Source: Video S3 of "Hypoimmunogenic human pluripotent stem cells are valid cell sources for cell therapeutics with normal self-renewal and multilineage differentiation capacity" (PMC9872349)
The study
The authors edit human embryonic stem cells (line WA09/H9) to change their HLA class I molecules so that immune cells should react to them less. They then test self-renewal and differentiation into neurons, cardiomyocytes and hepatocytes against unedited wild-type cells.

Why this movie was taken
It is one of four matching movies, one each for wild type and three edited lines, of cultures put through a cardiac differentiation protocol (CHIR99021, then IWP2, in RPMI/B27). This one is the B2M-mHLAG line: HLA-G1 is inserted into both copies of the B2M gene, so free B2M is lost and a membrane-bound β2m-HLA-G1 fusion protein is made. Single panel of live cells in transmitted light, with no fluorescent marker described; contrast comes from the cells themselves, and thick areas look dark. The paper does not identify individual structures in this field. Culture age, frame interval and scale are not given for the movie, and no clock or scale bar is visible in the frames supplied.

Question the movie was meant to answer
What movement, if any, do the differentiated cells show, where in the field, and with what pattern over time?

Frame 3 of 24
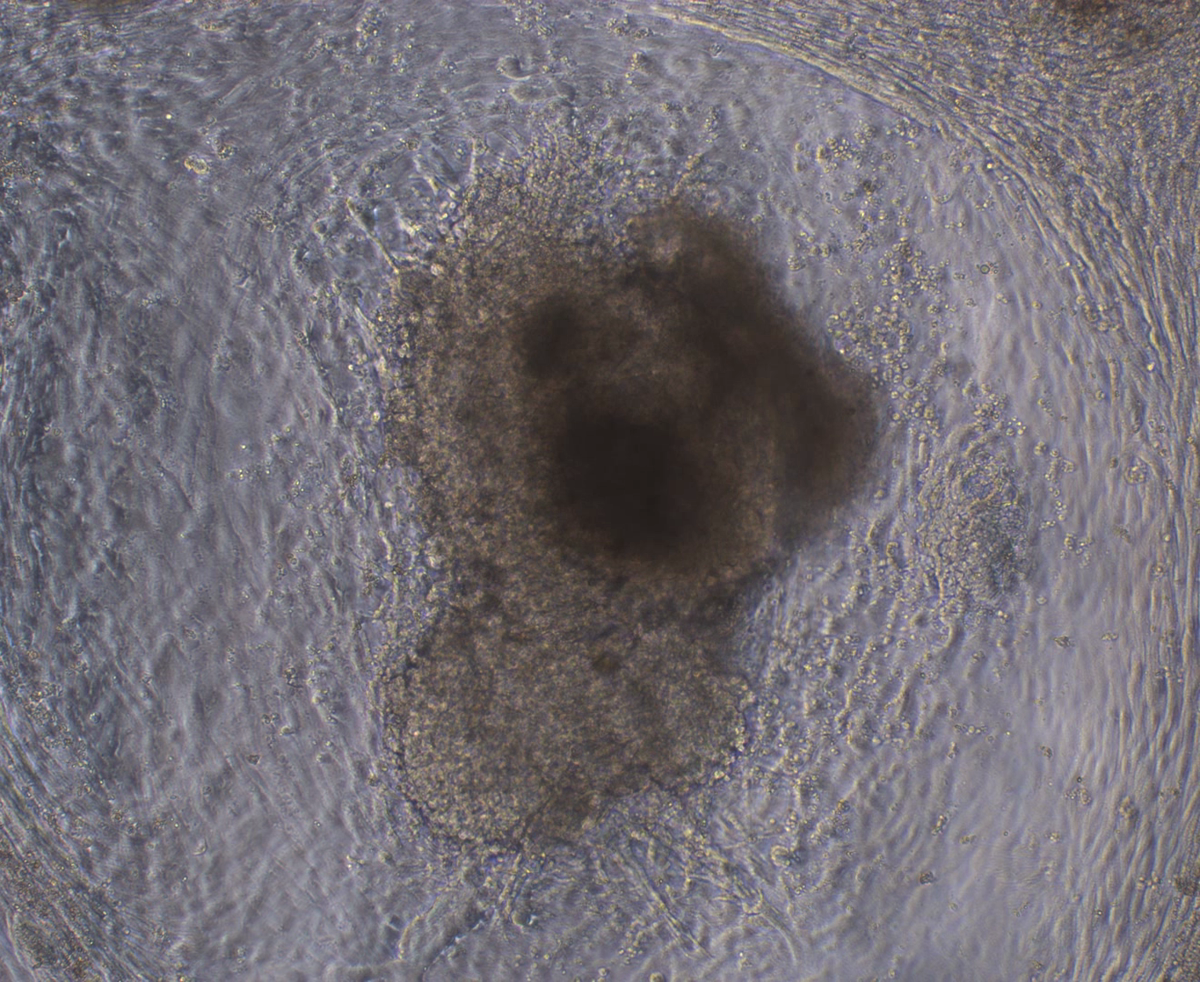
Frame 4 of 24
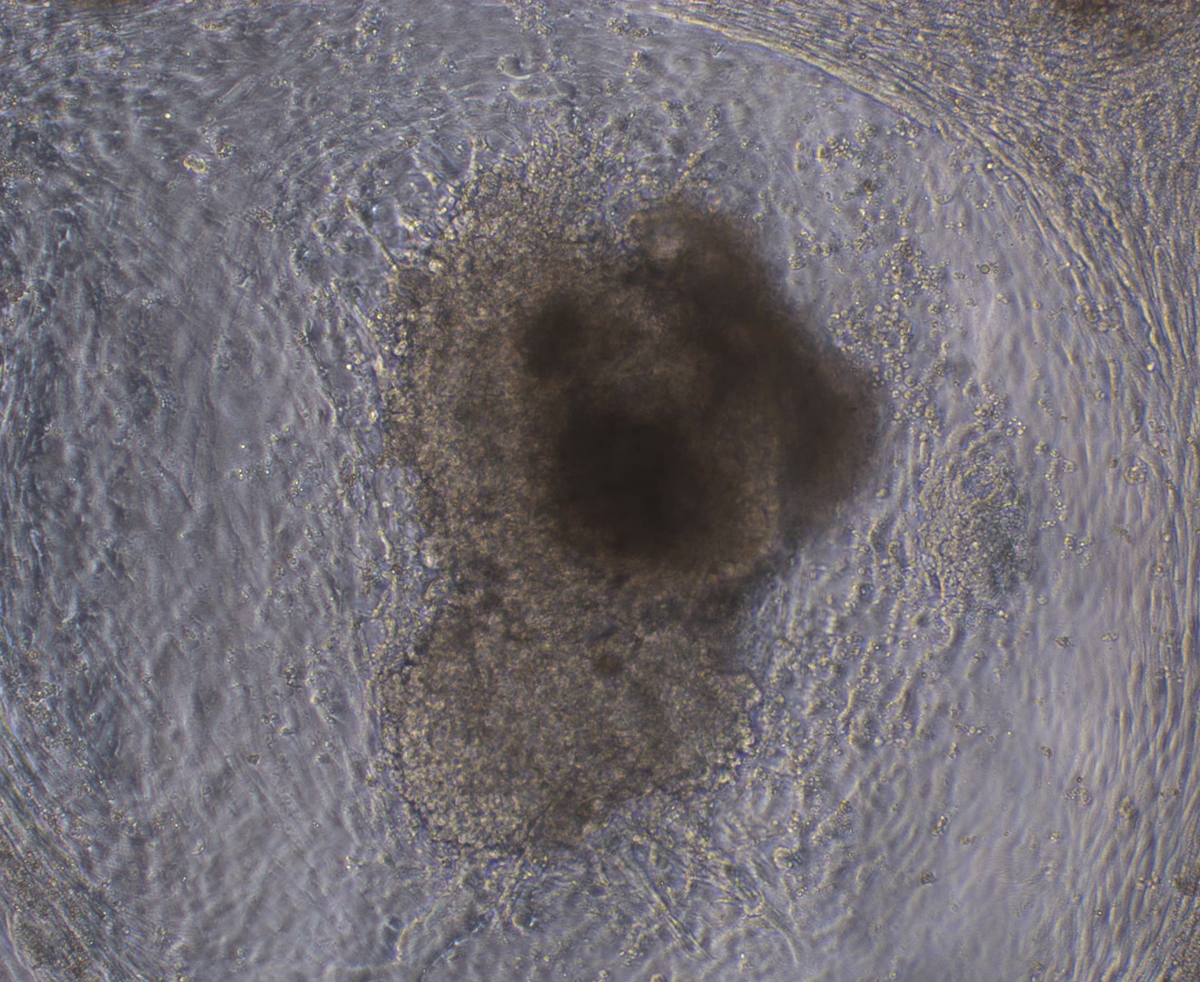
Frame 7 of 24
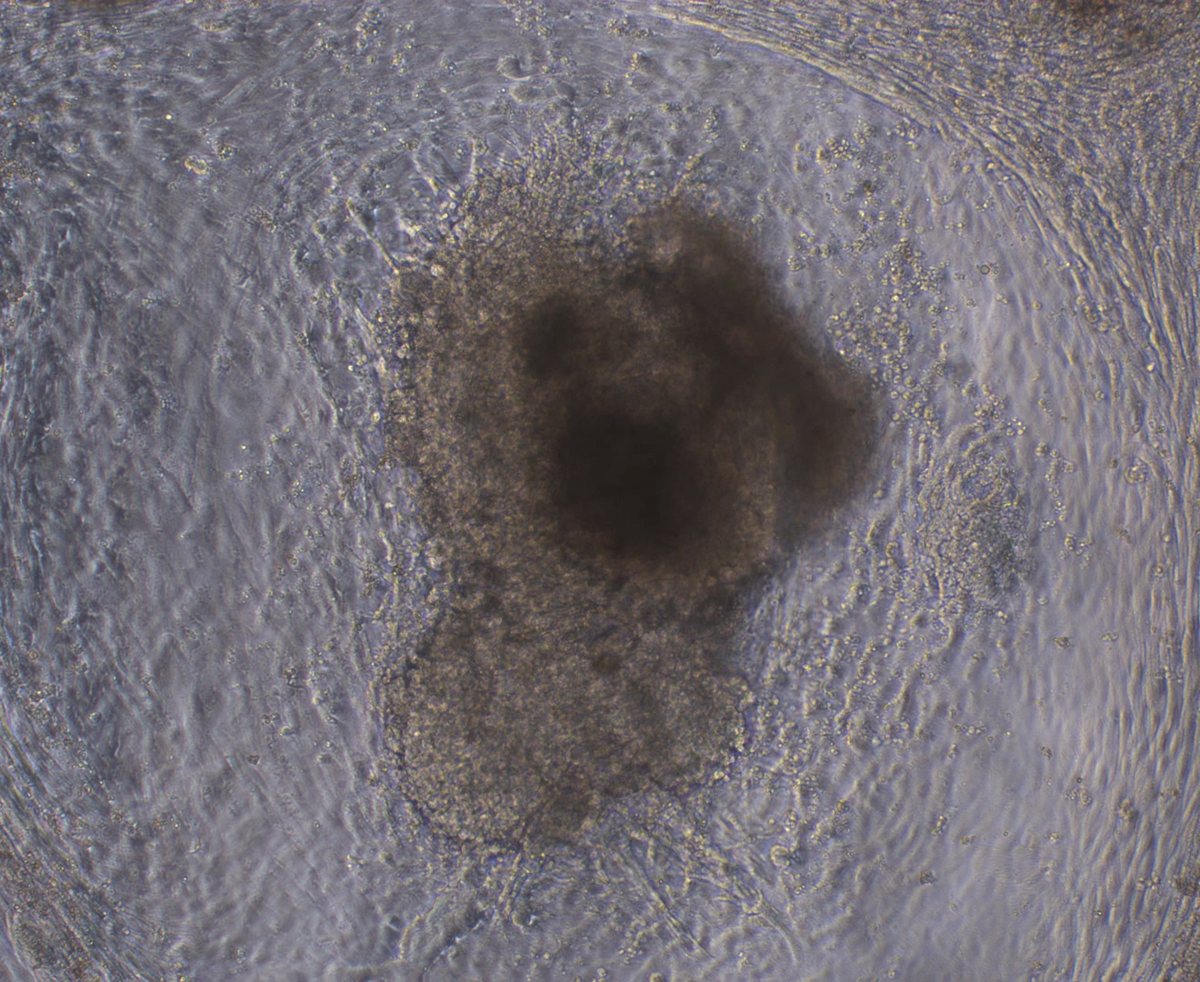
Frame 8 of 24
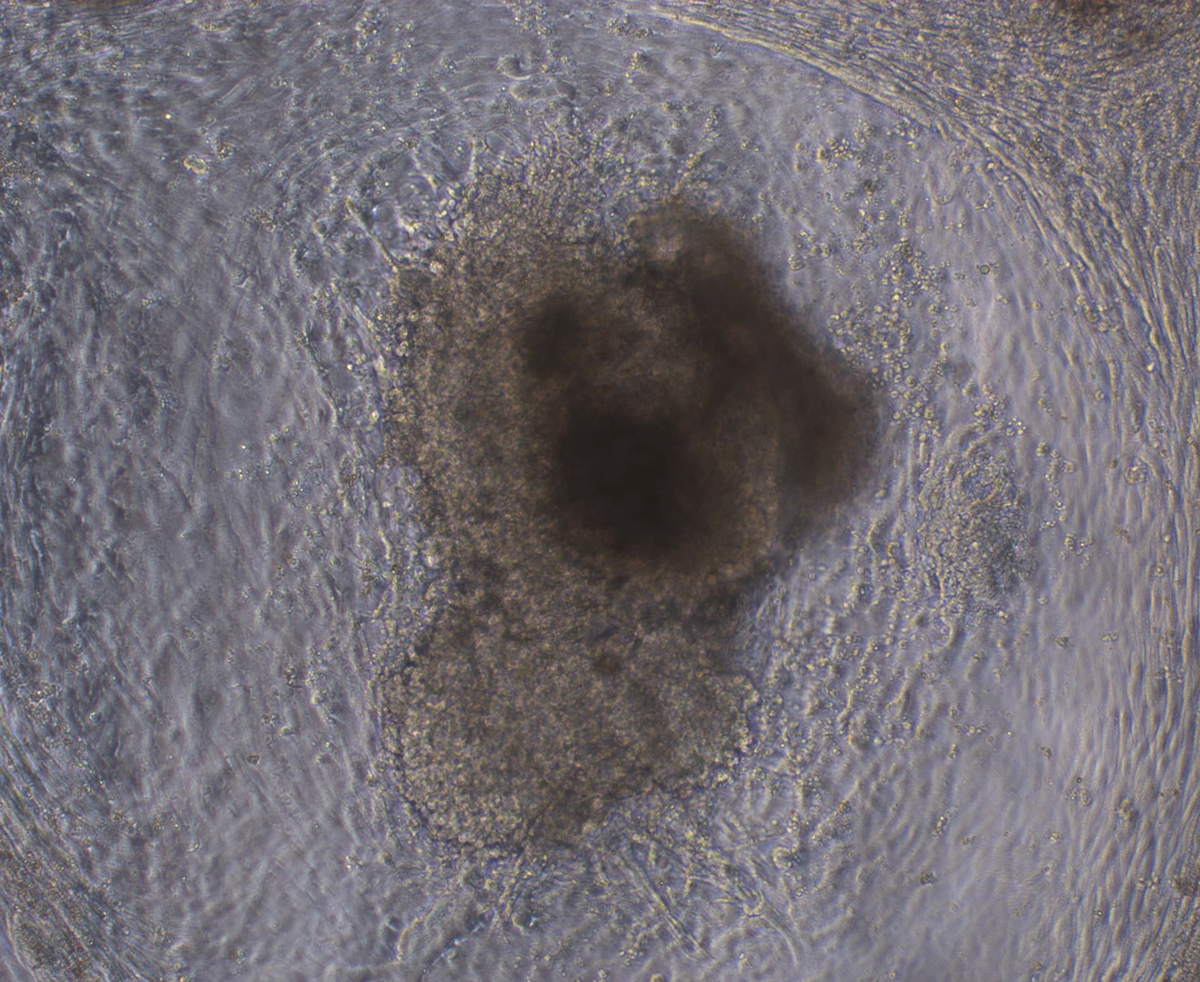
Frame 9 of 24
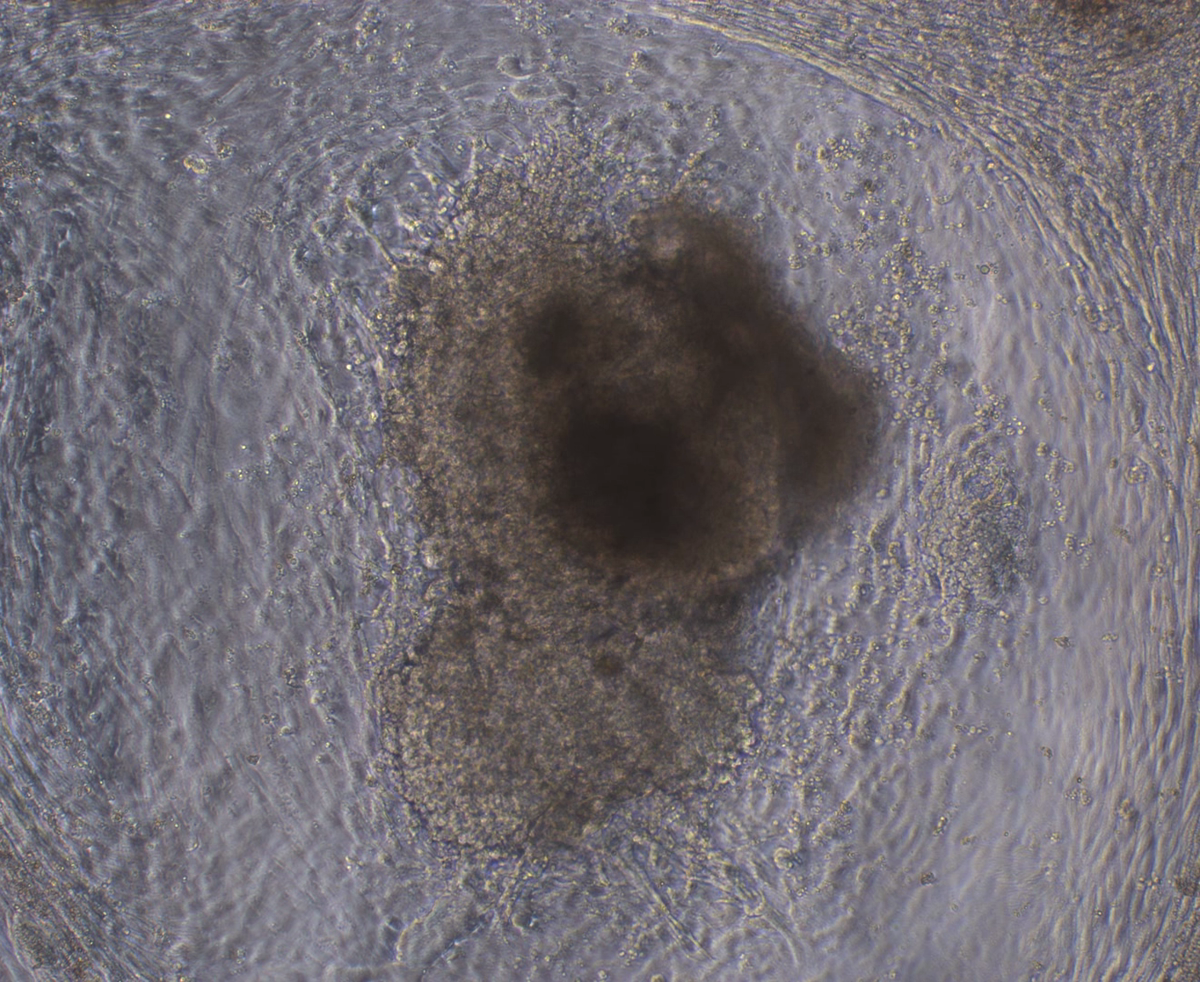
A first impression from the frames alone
Relaxation becomes slower from beat to beat, and sampling phase alone does not explain it. Seen: one frame after the shortened state under a tenth of the shortening remains in beat 1, about a third in beat 2 and nearly two thirds in beat 3; beat 3 still holds about a seventh two frames later. If all beats followed one falling curve with even sampling, beat 1, sampled higher on the curve at frame 3 than beat 3 at frame 14, should not be lower one frame later. Sampled sizes agree within about 10%. Inference: calcium removal or cross-bridge release slows, or the action potential lengthens. Fixed tissue viscosity should slow all beats alike.

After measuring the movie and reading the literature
Slower-looking heartbeats, but the movie's clock is unknown
In one clump of heart cells, three beats in a row leave more and more shortening one frame after their strongest frame (8, 36 and 61%), but the movie has too few frames and no timestamps, so this may come from uneven frame timing rather than from relaxation that really slows.

The test that would decide this, timestamps or the full-rate recording, cannot be run. The available substitute, drifting debris as a clock, was suggestive but not significant.

What is seen: one aggregate contracts three times, best sampled at frames 3, 7 and 13, then stays relaxed to frame 24. The sampled contractions are nearly equal (0.95, 1.02, 1.02). One frame later 8%, 36% and 61% of the shortening remains, in that order for 3 of 3 beats and 8 of 8 regions. Beat 3 still holds 14% two frames later. Intermediate frames look like tissue at intermediate positions rather than image blends, narrowly so at frame 14.

What follows is less than the reader claimed. If frames are even, beat 1 and beat 3 cannot share one falling curve, because frame 4 (0.079) lies below frame 15 (0.143). That is a violation of 6% of amplitude. Beats 1 and 2 can share a curve, and beat 2 departs from beat 3 by only 0.01, which is baseline error. So a slower third beat than first is supported, conditional on even timing; a stepwise slowing is not. Two fits disagree on the order of beats 1 and 2.

Cause is untested. Beat 1 would match beat 3 if its interval were 1.5-2.5 times longer. Debris outside the aggregate moved 1.4 px in the critical steps of beats 1 and 2 but about 0.8 px after frame 13, and using it as clock halves the misfit without added parameters. Yet 8 of 150 shuffled and 2 of 22 shifted clocks did as well, and a true per-beat slowing with two more parameters fits better. Debris speed at frame 8-9 goes against the idea, and floaters in the B2Mm/sHLAG movie show no abrupt timing fault. I keep uneven timing plus phase as the leading explanation at about 50%.

The main biological rival (35%) is ordinary: beat 3 follows a longer pause than beat 2, and heart-cell sheets relax over a longer time at lower rates (PMC7511828). Run-down of calcium removal has no direct evidence.

Of 3 other movies, 0 show progressive slowing. Only wild type is a clean test, with under 2% left one frame after 5 of 5 well-sampled beats. One field per genotype allows no genotype claim.

The source paper shows regular action potentials and no significant difference in duration between lines; I found no analysis of beat timing in the videos. Low interest: an uncertain, probably technical effect whose biological version is of a known kind.

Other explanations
1. Real interval-dependent relaxation, about 35%. For: beat 3 follows a 6-frame interval, beat 2 a 4-frame one; relaxation lasts longer at lower rates in iPSC-cardiomyocyte sheets; the per-beat time-scale fit is the best numerically. Against: the interval before beat 1 is unseen; three beats cannot test a relation; a 1.5-2 fold change for 4 to 6 frames is steep (inference). A longer action potential alone would delay the fall without stretching it (inference).
2. Progressive run-down (calcium removal or cross-bridge release slowing beat by beat), about 8%. Untested: no calcium or voltage signal. Against: only the beat 1 v 3 contrast is firm; sampled amplitude does not fall.
3. Phase alone on an evenly sampled curve, about 5%. It explains most of the 8/36/61 series, but not frame 4 below frame 15.
4. Codec lag, about 2%. Sharpness resets at frames 7 and 13 suggest compression refresh, making small tail residuals suspect; warp beats blend for frames 8, 14 and 15.
Stage drift is excluded as main cause: a 0.35 px jump at 6-7, with translation removed from the fit.

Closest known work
Nearest: PMC7511828 (opened). hiPSC-cardiomyocyte sheets at 150 Hz with synchronised field potentials: contraction-slow relaxation duration shortened as pacing rate rose; relaxation had fast and slow phases. Same: relaxation timing depends on beat interval. Differs: paced, time-stamped, steady state, unedited. Left as new if the slowing were real: only a change within three spontaneous beats of one edited-line aggregate, with no shown link to the edit.
PMC3984432 (opened): single iPSC-cardiomyocytes at 30 and 50 frames/s, relaxation about 200-610 ms in the rows read; adequately sampled.
PMC9299844 (opened): rigid v soft substrates; notes that faster beating could itself shorten contraction.
PMC6773847, PMC8178324 (not opened; search openings): irregular spontaneous interbeat intervals in hESC-derived cardiomyocytes.
A check found no study of relaxation mechanics in B2M/HLA-G edited cardiomyocytes, judged by search openings only.

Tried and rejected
A dropped frame as proven in WT: one frame missing after 16 gives a perfect period of 4, but an even period of 3.8 fits within 0.3 frame. Debris clock as proof: suggestive only, 8/150 shuffles and 2/22 shifts as good. Many-particle clock in the main movie: no particle passed. Background drift as clock: too noisy and inconsistent between patches. A first flow run on the other movies returned nothing; redone at half resolution. First common-curve fit was degenerate, with an instantaneous drop; redone with bounds. B2Mm/sHLAG: frames 13-14 both near 2.5 px then 0.09, other beats 0.7-1.5 px in one frame; inconsistent with identical evenly sampled beats, but amplitude variation explains it equally well.

